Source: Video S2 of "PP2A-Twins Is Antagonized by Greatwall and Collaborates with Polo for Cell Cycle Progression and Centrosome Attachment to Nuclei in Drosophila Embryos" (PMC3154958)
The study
The authors use Drosophila genetics and microscopy to ask how cell cycle kinases, including Polo, and a phosphatase work in the early embryo. At this stage many nuclei divide rapidly, at roughly 10-15 min intervals, in one shared cytoplasm (a syncytium).

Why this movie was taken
It is the wild-type control for a matching movie of an embryo from a mother carrying only one functional copy of polo. The live syncytial embryo here comes from a wild-type mother and expresses two markers: GFP-D-TACC (green), which marks centrosomes and spindles, and histone H2A-RFP (red/orange), which marks chromatin and so the nuclei. Single panel, swept-field confocal microscope, 100X oil objective. Images were taken every 45 s; the file has 10 frames, so about 7 min in all if every time point is included. No clock or scale bar is visible in the first and last frames.

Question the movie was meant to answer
In a wild-type embryo, how are centrosomes positioned relative to nuclei, and what happens to both over the time filmed?

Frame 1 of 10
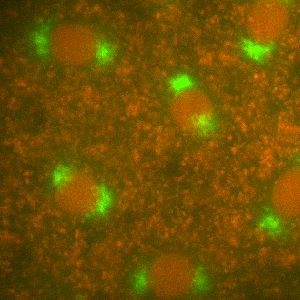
This early fly embryo keeps its nuclei in one shared cytoplasm, and each nucleus travels with a pair of centrosomes. Known from other work, the centrosomes nucleate microtubules, separate around the nuclear envelope, and stay tethered to it by dynein and linker proteins until they become the spindle poles. D-TACC, with its partner Msps, stabilises centrosomal microtubules, so GFP-D-TACC reports both the centrosomes and the microtubule-rich zone around them. Polo helps build the pericentriolar material and promotes mitotic entry. This wild-type control shows how tightly centrosomes hold to nuclei when Polo dosage is normal.

The nuclei are in late interphase or very early prophase: H2A-RFP fills smooth, round nuclei, with no condensed chromosomes resolved and no spindle. The centrosomes have already separated, since the four nuclei wholly in view each carry two D-TACC clouds, on roughly opposite sides and pressed against the nuclear edge. One cloud of the central nucleus overlaps it, probably because it lies above or below the nucleus's midplane. The ragged D-TACC outlines suggest short microtubule asters. Wide nuclear spacing suggests an earlier syncytial cycle. The grainy cytoplasmic signal may be histone stored on lipid droplets, or yolk autofluorescence.

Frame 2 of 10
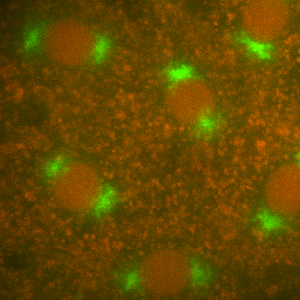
The nuclei are still in interphase and apparently swelling, while their centrosome pairs move further apart without letting go. All four wholly visible nuclei look roughly a tenth wider, and H2A-RFP still fills them evenly with no chromosome condensation, so mitotic entry has not visibly begun. Growth at this stage is probably driven by importin-dependent uptake of nuclear proteins as the envelope expands. A small focal shift toward the nuclear midplanes could also contribute.

The D-TACC clouds separate in every complete pair, most clearly at the central and lower-left nuclei, where the gain exceeds the increase in nuclear width. The centrosomes are therefore probably still moving toward opposite poles, or their axis is tilting into the imaging plane. The central nucleus's lower centrosome now lies mostly at its rim, consistent with its earlier overlap being a matter of depth. Each cloud remains against its nucleus as the nuclei drift together, so the tethers hold, presumably through dynein pulling on astral microtubules.

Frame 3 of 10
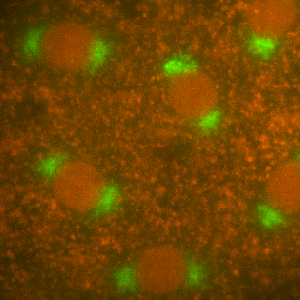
The centrosome pairs are settling at opposite poles of their nuclei, and separation is nearly complete. The central pair, the closest at the start, spreads about 15% further and the lower-left pair about 10%, while the upper-left and bottom pairs, already the widest, change by only a few percent. All four now have similar spacing, which suggests a geometric limit: once the centrosomes are opposite each other, further sliding along the envelope cannot separate them. The central nucleus's lower D-TACC cloud no longer overlaps its face, so part of that pair's gain probably comes from its axis tilting closer to the imaging plane.

The nuclei shift by small amounts in different directions, the central one upward and the bottom one sideways, yet each carries both centrosomes with it. This supports a physical tether better than whole-field drift would. The clouds sit as broad caps against the nuclear edge, consistent with asters gripping the envelope. Swelling has largely levelled off, and H2A-RFP remains even and round-edged, so chromosome condensation is not yet detectable.

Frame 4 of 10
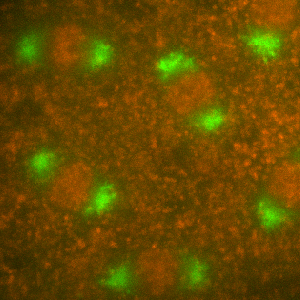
The nuclei are entering mitosis together, within one 45 s interval. H2A-RFP has changed from an even, round-edged fill to a smaller, mottled mass with blurred borders at every nucleus, which fits chromosome condensation in prophase. A focal shift could soften the edges but would not readily explain the mottling. The synchrony fits Cdk1–cyclin B activation in shared cytoplasm.

The chromatin masses narrow by roughly a fifth or more along the line between their centrosomes, and less across it at most nuclei; the upper-left one is the most striking. Polar microtubules may be indenting the envelope. In fly embryos the envelope is known to distort just before it opens, and then to open only at the poles from prometaphase while the rest stays largely intact (PMC3154949); no envelope marker shows that step here.

Most D-TACC clouds brighten and thicken, as expected when Polo and Aurora A drive centrosome maturation and TACC recruitment. Gaps now separate some clouds from the H2A-RFP, but centrosome spacing grows only modestly, most at the bottom pair. The gaps therefore come largely from chromatin retracting, rather than from centrosomes detaching. No spindle is resolved yet.

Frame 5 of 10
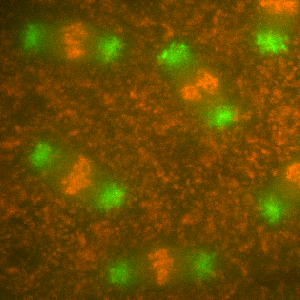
The nuclei have moved into prometaphase: spindles are forming and chromosomes are gathering midway between the poles. Over this 45 s, H2A-RFP condenses from broad, mottled masses into brighter, irregular bars lying across the centrosome axis at all four complete nuclei. The central chromatin forms two clumps, but they lie side by side across that axis, so this is uneven congression rather than anaphase separation. Microtubule capture by kinetochores, together with motor forces on the chromosomes, probably drives the alignment.

A continuous D-TACC band now reaches from each pole to the chromatin in all four, where almost none stood above the cytoplasm 45 s earlier. This fits spindle microtubules growing inward through openings at the poles, though individual fibres are not resolved. The D-TACC clouds become rounder and less ragged without clearly shrinking, so the asters are changing shape, but tighter focusing of the poles is not shown. Pole spacing grows by about 8–14%, probably through spindle elongation. The wider gaps therefore do not mean centrosome loss: each pair still brackets its chromosomes, now presumably linked mainly by the spindle instead of by the nuclear surface.

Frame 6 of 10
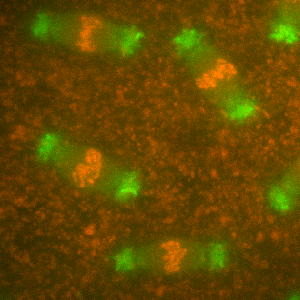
The nuclei have reached late prometaphase or early metaphase, and their bipolar spindles are strengthening. The D-TACC bands from pole to chromosomes brighten by roughly a third to two-thirds in all four complete spindles. This fits D-TACC and Msps loading onto growing spindle microtubules. The cytoplasmic granules are largely missing from these bands, but they were already absent from the nuclear interiors and sparse around the centrosomes in interphase. The spindle therefore probably inherits a granule-poor space, kept clear by microtubules and by the largely intact envelope known in fly embryos (PMC3154949).

The central spindle's two chromatin clumps have joined into one bar, supporting uneven congression. The H2A-RFP bars remain ragged, with looped arms resolved in the lower-left spindle, and stay midway between the poles: no anaphase yet.

Pole spacing grows by roughly a tenth in every spindle, probably through microtubule growth and outward sliding by kinesin-5. Several poles broaden across the spindle axis, so they are not visibly tightening into points. The spindles shift together, indicating whole-field drift, and no centrosome detaches.

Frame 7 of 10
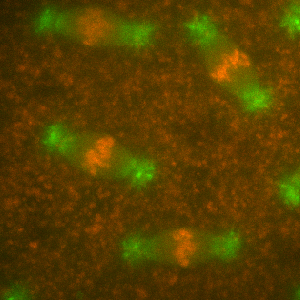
The spindles have reached metaphase or are very close to it, and they are now holding their length. Pole spacing changes by only a few percent at all four, after growing roughly a tenth in the previous interval. This plateau fits a balance between outward sliding by kinesin-5 and opposing forces, probably including kinesin-14 (Ncd) and microtubule depolymerisation at the poles.

H2A-RFP remains one mass midway between the poles in every spindle, so sister chromatids have not visibly separated. The lower-left chromosomes lose their open loops and pack into a more solid bar, though the plates remain ragged. The upper-left mass turns broad and dim, most likely because its plate tilted or left focus, although very early anaphase cannot be excluded there.

D-TACC spreads into looser polar clouds that extend along the spindle. Bright spots within one lower-left pole could be separating centrioles or just uneven pericentriolar material. The spindles drift together, with both centrosomes still at their poles.

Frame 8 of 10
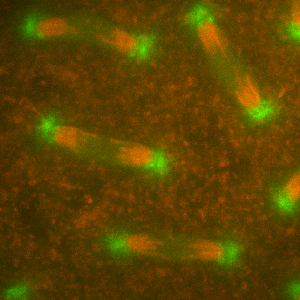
The nuclei have entered anaphase together: within this 45 s interval, each metaphase plate has split into two chromatid sets that now lie against opposite poles. The partly visible spindles at the edge also carry chromatin beside their poles. This synchrony fits APC/C triggering securin and cyclin B destruction, freeing separase to cut cohesin throughout the shared cytoplasm. The upper-left spindle is not clearly ahead, so its broad mass in frame 7 was more likely tilt or defocus.

Two movements contribute. Chromatin-to-pole distance roughly halves (anaphase A), probably as kinetochore microtubules shorten at both ends, and chromosome arms trail toward the midzone. The poles also move apart by about a fifth to a quarter (anaphase B), ending the metaphase plateau. In fly embryos this elongation comes from kinesin-5 sliding once depolymerisation at the poles is suppressed (PMC5192431).

D-TACC draws back into compact polar caps, yet a continuous, slightly narrower band still spans the midzone between the separated chromatids of every complete spindle. This fits interpolar microtubules of a central spindle persisting there, the very fibres that sliding motors would push apart. Each chromatid set now adjoins one centrosome, re-establishing close pairing before any new envelope is discernible.

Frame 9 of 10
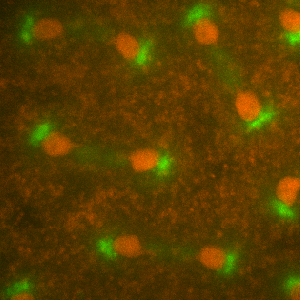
The nuclei are now in telophase: each daughter chromatid set has become a compact, nearly smooth-edged round nucleus. The trailing arms seen in anaphase have been drawn in, leaving only short points toward the midzone, clearest at the left daughter of the lower-left spindle. This suggests that nuclear envelope is resealing around the chromatin as PP2A-type phosphatases reverse Cdk1 phosphorylation, although no envelope marker shows it directly.

Pole separation slows to about 4–10% per spindle, so anaphase B is nearly complete. Chromatin centres separate further than that, largely because the arms have retracted. The midzone D-TACC band narrows by about a third and loses a fifth to two-fifths of its signal, but a thin strand still links sister nuclei. This fits the central spindle bundling together and starting to disassemble.

Every complete daughter keeps one D-TACC cap pressed against its outer side. Many caps stretch across the former spindle axis, and the leftmost upper one shows two bright spots, probably centrosomes beginning to split for the next cycle. Pairing has thus survived the handover from spindle to new nucleus.

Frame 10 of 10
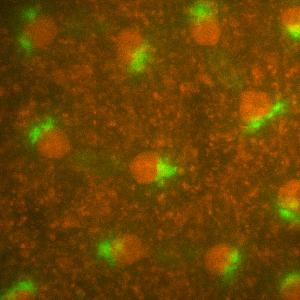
The daughter nuclei are entering the next interphase, and their centrosomes are separating for the next division. Every complete daughter becomes rounder or broader and roughly a fifth wider, while H2A-RFP dims and loses its points toward the midzone. Total H2A-RFP over each nuclear area stays nearly constant, so the same histone is spread more widely. This fits chromatin decondensing inside a resealed envelope that is importing protein; slight defocus may add to the dimming at some nuclei.

The leftmost upper daughter's two D-TACC spots are now distinct clouds on its flank, about two and a half times further apart than 45 s before. The lower daughter of the central spindle has two lobes joined by a bridge. The left daughter of the lower-left spindle and both daughters of the bottom spindle also carry two-lobed caps; one bottom lobe lies over its nucleus, so that pair is probably separating partly in depth. The other three complete daughters show no clear split. Midzone D-TACC has almost gone.

Through one wild-type mitosis, every centrosome followed in view stayed with its spindle pole or nucleus: none was seen to detach, and pairs begin separating along their nuclei again.

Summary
In the syncytial fly embryo, nuclei share one cytoplasm, and each centrosome pair organises the microtubules that divide its nucleus. Times assume 45 s per frame. From 0 to 1.5 min, the nuclei swelled in interphase while their centrosomes approached opposite poles, pressed against the nuclear edge. By 2.25 min, H2A-RFP had become mottled and compact in every nucleus, consistent with shared Cdk1 activation, and most D-TACC clouds had brightened. Spindles formed by 3 min and strengthened by 3.75 min as chromosomes congressed. Pole spacing plateaued near 4.5 min at metaphase, when outward and inward forces presumably balanced. By 5.25 min, every complete spindle was in anaphase: chromatids neared the poles, poles moved apart by a fifth to a quarter, and D-TACC contracted into caps while a midzone band persisted between the chromatids. Compact daughter nuclei appeared at 6 min. By 6.75 min they were swelling and decondensing, and many centrosomes had begun to split for the next cycle. The movie therefore covers one mitosis, from late interphase to early interphase.

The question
The movie answers this clearly for the few nuclei wholly in view. Wild-type centrosomes sit against the nuclear edge, one on each side (frames 1–3). They become spindle poles when chromatin condenses (frames 4–7), so the gaps there reflect chromatin retraction and spindle growth, not detachment. Each centrosome adjoins a chromatid set in anaphase (frame 8) and a daughter nucleus afterwards (frames 9–10), where many begin separating in pairs. I saw no centrosome detach. One lobe projects beyond its nucleus in frame 10, but it remains joined to a cap at the edge. In the matching polo11/+ embryo, by contrast, one centrosome at each of the two complete nuclei stands off before chromatin condenses, at about two or more nuclear radii from the centre; here at frame 3 the distance is about 1.2–1.5 radii. Both centrosomes of those nuclei still form spindle poles later. One embryo of each kind cannot give detachment rates, distances in depth, or the mechanism of Polo's contribution.

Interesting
1. The two clearest centrosome splits in frame 10 (the leftmost upper daughter and the lower daughter of the central spindle) lie within about 10° of perpendicular to the former spindle. This could turn the next division axis by about 90° and spread the nuclei. Confidence is moderate for the geometry but low for generality; the left daughter of the lower-left spindle looks more oblique, and one bottom pair overlaps its nucleus. Tracking centrioles in 3D over two cycles would test it.

2. Five of eight complete daughters show two-lobed caps in frame 10, but lobe spacing differs more than twofold, despite near-synchronous anaphase. Local control of centrosome separation is possible, but tilt in depth could explain it, so confidence is low. Z-stacks with a centriole marker and faster imaging would distinguish these.

3. Cytoplasmic granules are largely missing from spindles, but also from nuclei and, more weakly, from the centrosome zones before any spindle forms. The spindle may therefore inherit the nucleus's granule-free space behind a largely intact envelope, with asters clearing the poles. I am fairly sure of the exclusion and its early start, unsure of the cause. An ER-membrane marker, inert tracers of different sizes and acute microtubule depolymerisation would test it.

